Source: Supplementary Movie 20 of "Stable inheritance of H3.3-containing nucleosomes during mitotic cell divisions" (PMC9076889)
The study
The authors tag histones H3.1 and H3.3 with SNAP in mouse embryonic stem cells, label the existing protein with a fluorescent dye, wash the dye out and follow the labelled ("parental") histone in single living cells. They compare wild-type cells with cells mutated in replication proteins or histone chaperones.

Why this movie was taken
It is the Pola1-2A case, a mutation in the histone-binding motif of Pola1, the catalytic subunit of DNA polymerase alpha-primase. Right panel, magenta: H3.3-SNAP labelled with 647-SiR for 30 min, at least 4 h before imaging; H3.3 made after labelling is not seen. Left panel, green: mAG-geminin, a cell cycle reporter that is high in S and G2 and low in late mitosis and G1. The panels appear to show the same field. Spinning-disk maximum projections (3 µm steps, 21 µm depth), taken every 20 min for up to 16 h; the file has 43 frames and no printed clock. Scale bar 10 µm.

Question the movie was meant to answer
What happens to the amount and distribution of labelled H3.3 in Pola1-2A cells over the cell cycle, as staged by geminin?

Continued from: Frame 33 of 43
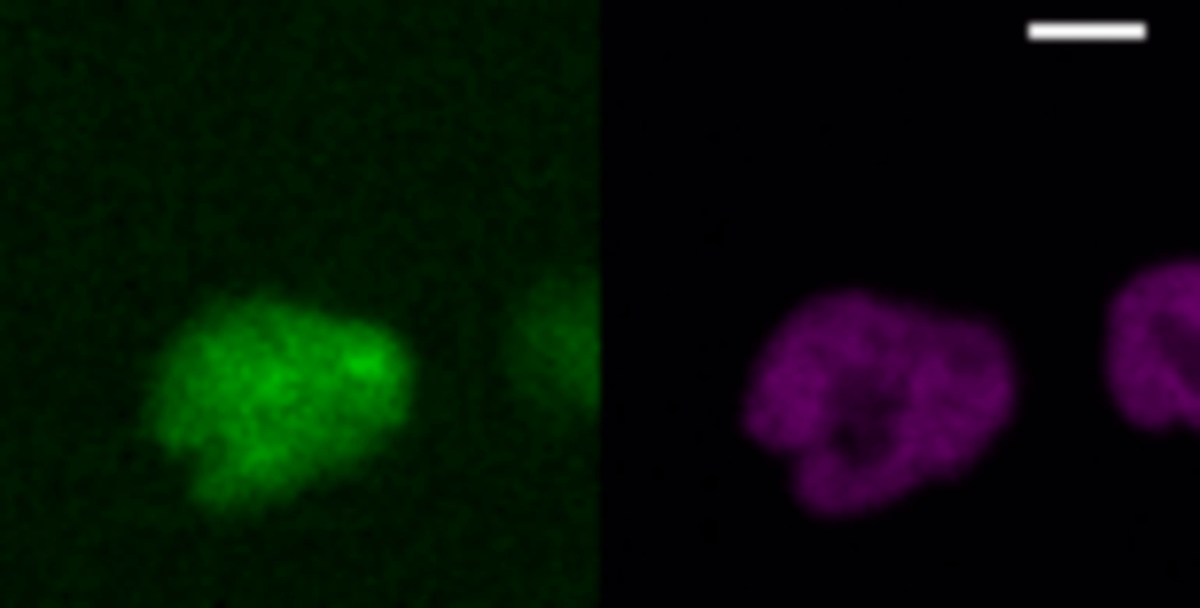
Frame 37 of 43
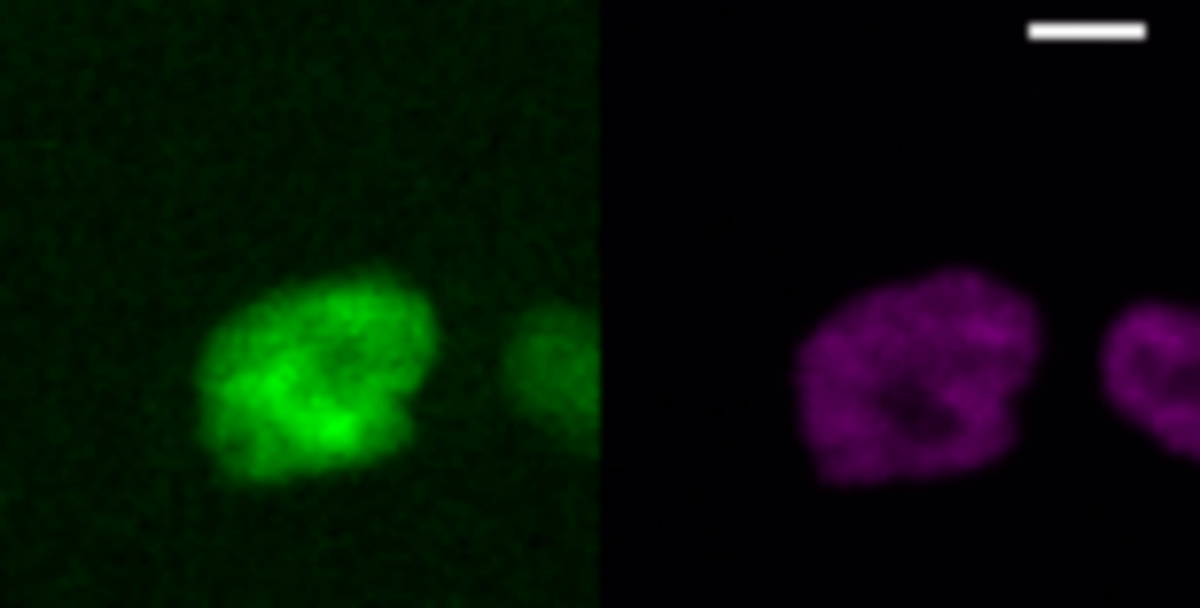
The first cell is probably in G2, or late S at the earliest: its geminin rises by about half per area over these 80 minutes, mostly in the last 40, so APC/C is evidently still off. The nucleus first lengthens to about 26 µm and then draws in to 24 µm, ending only slightly smaller than it began. Compaction is therefore too small to explain the rise, and synthesis outpacing degradation probably does. The neighbour's geminin rises too, by about three quarters, but remains much lower; it is probably accumulating its own, though some of the shared gain could be imaging.

Old H3.3 stays near its previous level per area and still surrounds the large hole, with no mitotic condensation. The summed signal falls only about 4%, so the Pola1 mutant shows no abrupt loss late in interphase.

The nucleus moves 3–4 µm toward its neighbour; its old notch fills while another opens on the facing flank, consistent with shifting cytoskeletal pressure. Geminin's peak moves from the lobe back to the largest H3.3-poor hole, partly reviving the nucleolar link.

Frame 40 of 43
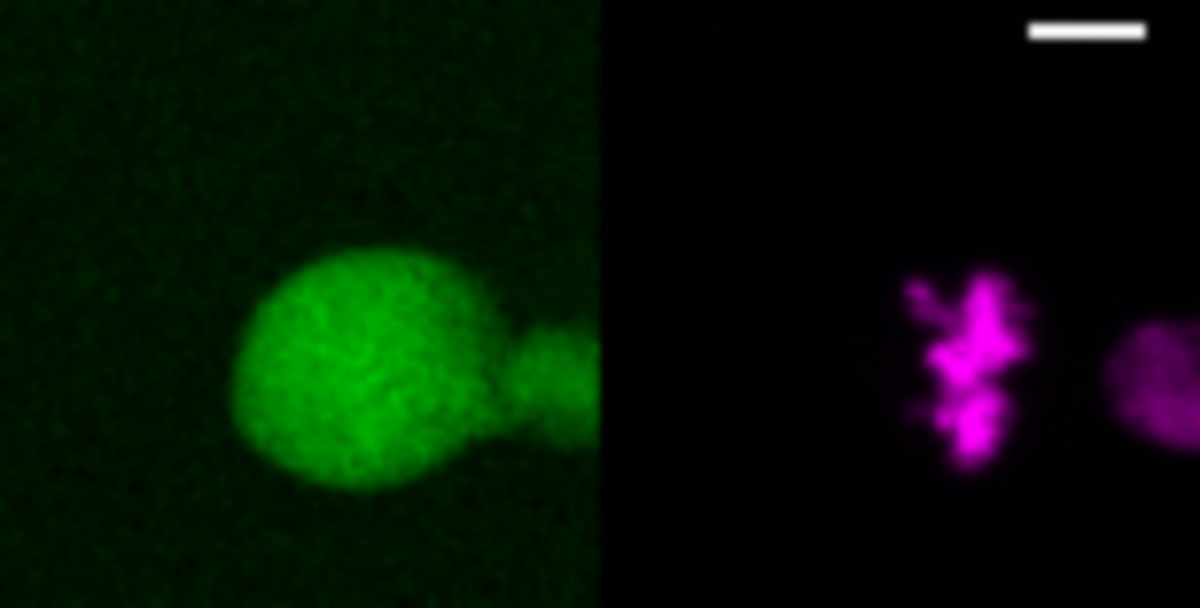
The first cell enters mitosis, settling the earlier uncertainty: by the preceding time points it was in G2. For the first 20 minutes it still looks interphase. By 40 minutes its old H3.3 has gathered into coarse clumps, consistent with prophase condensation, and geminin is spreading past the nuclear edge, so the nuclear envelope is probably becoming leaky.

At one hour the chromosomes form a plate about 17 µm long, with a few arms or late chromosomes projecting, so the cell is in late prometaphase or early metaphase. Geminin fills a rounded cell about 21 µm across. Its brightest level falls, but its total over the cell does not, which fits release into the cytoplasm rather than destruction; APC/C has probably not yet turned on it, perhaps because the spindle checkpoint still holds.

Old H3.3 brightens sharply because condensation packs it into a smaller area: its summed signal stays within about 4% of the G2 level, with few pixels clipped. The interphase neighbour hardly brightens. No clear H3.3 appears off the chromosomes, so the Pola1 mutant carries its remaining parental pool into mitosis. How evenly sister chromatids share it remains untested until they separate.

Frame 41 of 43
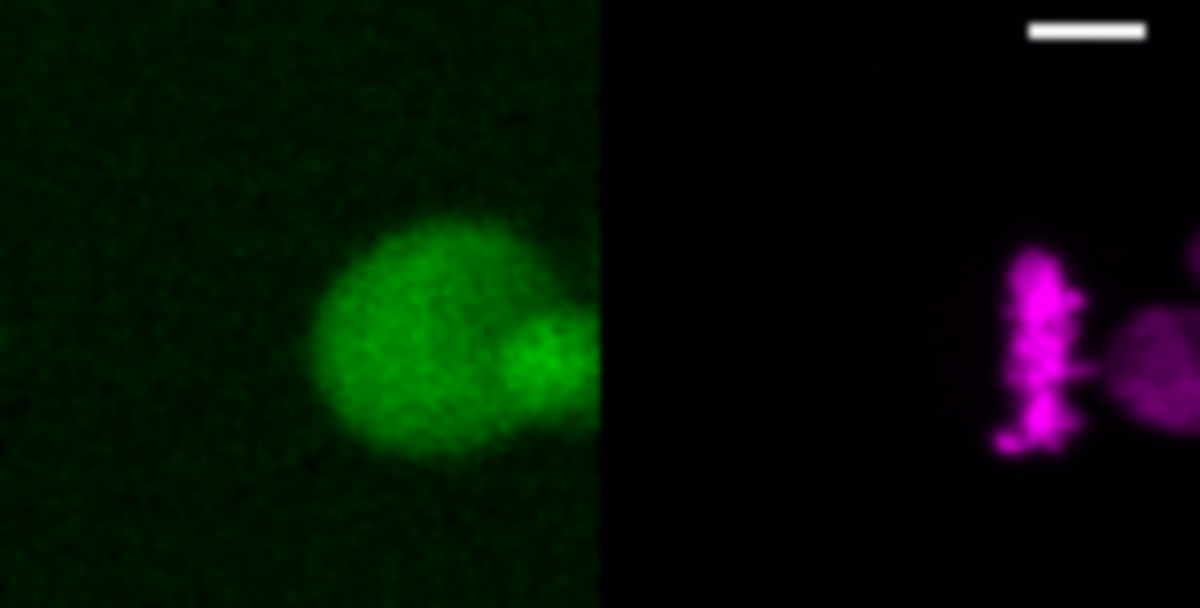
The cell has advanced from late prometaphase or early metaphase to a well-aligned metaphase. Over these 20 minutes, spindle microtubules and chromosome motors have probably drawn in the stray chromosomes: the long outlying arm is gone, and the H3.3-labelled plate tightens to a straight band about 18 µm long and 5–6 µm wide. A small knob at one end and a few short projections remain, probably chromosome arms or a chromosome still settling.

Geminin still fills the rounded cell but is about a quarter dimmer over the cell centre. APC/C-Cdc20 may be starting to destroy it as the spindle checkpoint is satisfied, though a single drop could include focus variation. The neighbour's apparent geminin gain is probably projection overlap with the mitotic cytoplasm.

Old H3.3 stays on the chromosomes, with none clearly released; the plate's summed signal is within about 5% of the previous level, though a few per cent of its pixels are clipped. The sisters have not separated, so sharing in this Pola1 mutant is still untested. The plate stays central as the whole cell shifts about 6 µm toward its interphase neighbour.

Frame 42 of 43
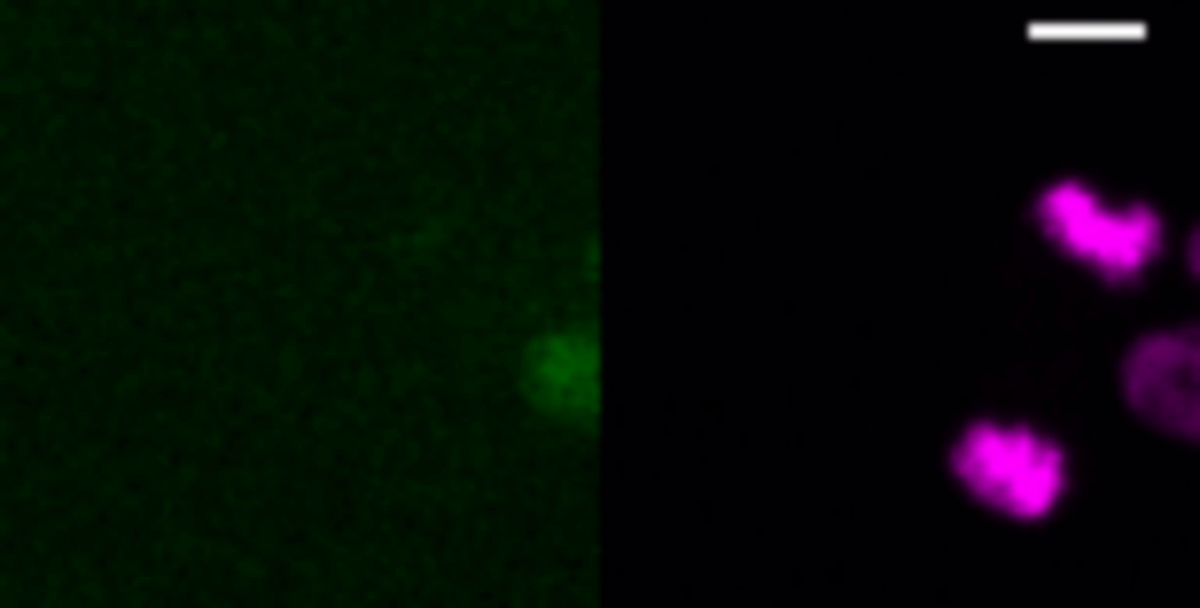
The cell has passed through anaphase into late anaphase or telophase. Within 20 minutes the metaphase plate is replaced by two compact H3.3-labelled chromatin masses, each about 12–13 µm by 9 µm and 23 µm apart. With the spindle checkpoint satisfied, APC/C-Cdc20 has probably destroyed securin and cyclin B, freeing separase to cut cohesin. Geminin, another APC/C target, falls almost to background here while persisting in the interphase neighbour, so this is cell-specific destruction. The neighbour's dimmer signal supports the earlier overlap reading.

Both masses carry strong old H3.3, with no visible bridge or lagging chromosome. Their summed signals are nearly equal, about 51 to 49, although roughly an eighth of each is clipped. Even equal totals would not exclude strand bias in this Pola1 mutant, because each sister mixes leading- and lagging-strand segments.

The line joining the daughters lies only about 20° from the old plate's length rather than across it. Each mass is elongated across that line, as anaphase plates face each other along a spindle. This favours rotation of the whole division apparatus over daughters twisting separately, perhaps because the neighbour constrains it. Cytokinesis cannot be confirmed without a membrane marker.

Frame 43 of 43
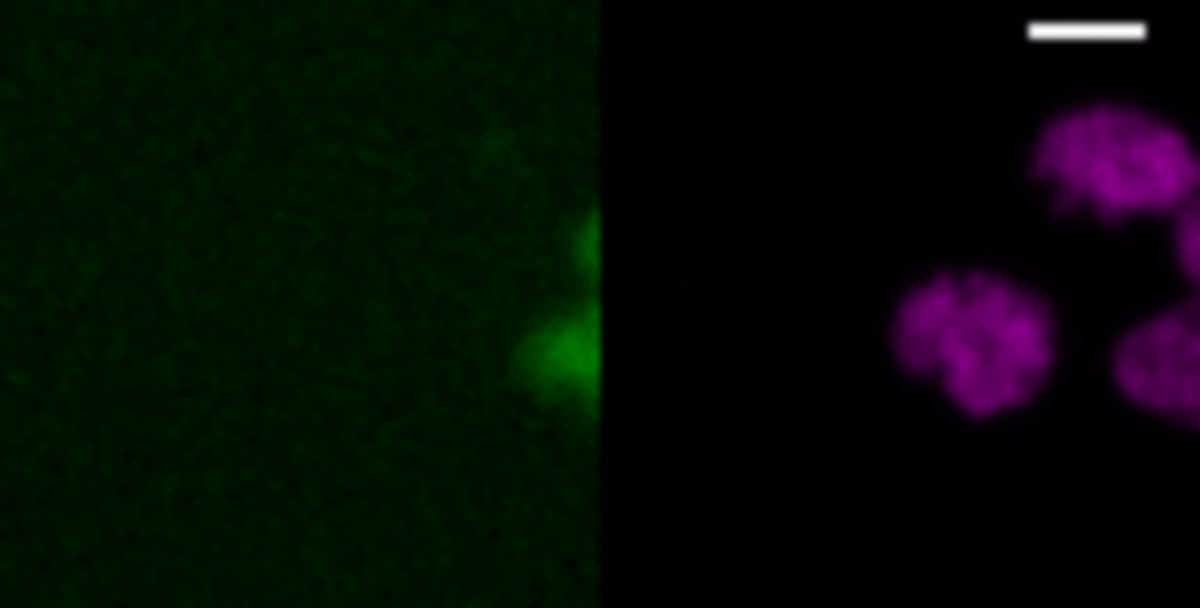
The two daughters are leaving mitosis and rebuilding interphase nuclei, probably in very early G1. As mitotic phosphorylation is reversed and condensin activity falls, their H3.3-labelled chromatin unpacks from compact masses to lobed nuclei about 14–15 µm long, with a paler centre in the daughter lying apart from the neighbours. Geminin stays at background in both, as expected with APC/C-Cdh1 now active, while in the interphase neighbour it climbs back to about its level before the mitotic cell rounded against it.

Old H3.3 dims sharply per area as it spreads out, while each daughter's summed signal changes by only about a tenth or less, so this is decompaction rather than sudden loss. With clipping gone, the daughters can be compared: the one with the smaller nucleus is slightly brighter per area, and they share the label about 47 to 53, with a little of the smaller one merging into a neighbouring nucleus. Together they carry about 90% of the signal the mother nucleus showed in G1. This Pola1 mutant cell therefore passes most of its parental H3.3 to both daughters without gross asymmetry. Slow loss and strand bias remain unresolved.

The daughters travel together, by about 6 and 12 µm, past the nearly stationary neighbour, draw about 2 µm closer, and their axis turns by almost another 20°, probably as they respread and reattach.

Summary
Old H3.3 can only be kept, moved, diluted by division or lost, while the geminin reporter tracks APC/C activity. This Pola1-2A cell begins in probable G1 with no detectable geminin (0 h). Geminin emerges from the noise within 20–40 min and clearly fills the nucleus by 2 h 40 min, so APC/C-Cdh1 has probably switched off as S phase begins. It keeps accumulating through probable S and G2 until about 12 h, with one neighbour lagging behind by roughly two and a half hours or more. The nucleus enlarges, turns and repeatedly deforms, while its old H3.3 dims gradually per area but stays throughout the chromatin.

At about 12 h 40 min chromatin condenses and geminin begins leaking from the nucleus. By 13 h the chromosomes form a plate in a rounded, geminin-filled cell, aligned at 13 h 20 min. By 13 h 40 min the sisters have separated and geminin has fallen almost to background, consistent with APC/C-Cdc20 activation. At 14 h two geminin-negative daughters are unpacking H3.3-labelled chromatin into early G1 nuclei.

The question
The movie answers this partly. From frame 1 to frame 38 labelled H3.3 falls by almost half per area, but the nucleus spreads by about half, so the summed signal falls only about 18%. It is flat to slightly higher through the first 5 h, when geminin is already rising (frames 1–16), and then declines slowly, with no abrupt loss and no region emptied. The lower-geminin neighbour also dims, pointing to bleaching or slow turnover. The mitotic brightening is condensation, with the sum kept within about 5% (frames 38–41). The two daughters share the label almost evenly and together hold about 90–95% of the first-frame signal (frames 42–43). Because that exceeds the late-interphase sum, part of the interphase decline is probably an effect of projecting a large nucleus, not histone loss. Frame 26 should be excluded unless its background offset is subtracted.

The wild-type cell of Supplementary Movie 16 behaves much alike: its sum dips by about 13% in interphase and its daughters hold about 86–89%. The Mcm2-2A and Mcm2-2A + Pole4 KO cells (Movies 18 and 19) also reach sums about 16–20% below their start before mitosis. So this cell gives no sign of a Pola1-2A-specific loss, but one cell per genotype cannot exclude a modest effect. Leading- versus lagging-strand bias is not visible.

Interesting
Geminin favours the largest H3.3-poor hole from its first clear appearance (about frame 5) to frame 30, at roughly 1.2–1.5 times the level over comparably deep chromatin. The excess fades in frames 31–35, when the side lobe is often brightest, and returns by frame 37. The reporter may enter or be retained in nucleolus-like, chromatin-poor regions. Confidence is moderate for the pattern and low for the cause, because it is intermittent in the wild-type cell and weak or absent in the two Mcm2 mutant cells checked. A nucleolar marker, single z-slices and free mAG as a control would test this.

The nucleus turns by about 130° between frames 9 and 18, its large and small holes swinging together, and notches later open and fill within 20–60 minutes. Cytoskeletal forces probably act on a soft nucleus. Confidence is high for rotation and low for the cause. Faster 3D imaging with actin, microtubule and lamin markers, plus myosin or microtubule inhibitors, would help.

The daughters separate along a line only about 20° from the old plate's length (frames 41–42), with each chromatin mass facing the other along that line, and then move together past the neighbour (frame 43). Rotation of the whole spindle or dividing cell, perhaps against neighbours, could reposition them in the colony. Confidence is high for the reorientation but low for the cause. Imaging tubulin and membrane every minute, in isolated and crowded cells, would distinguish these.

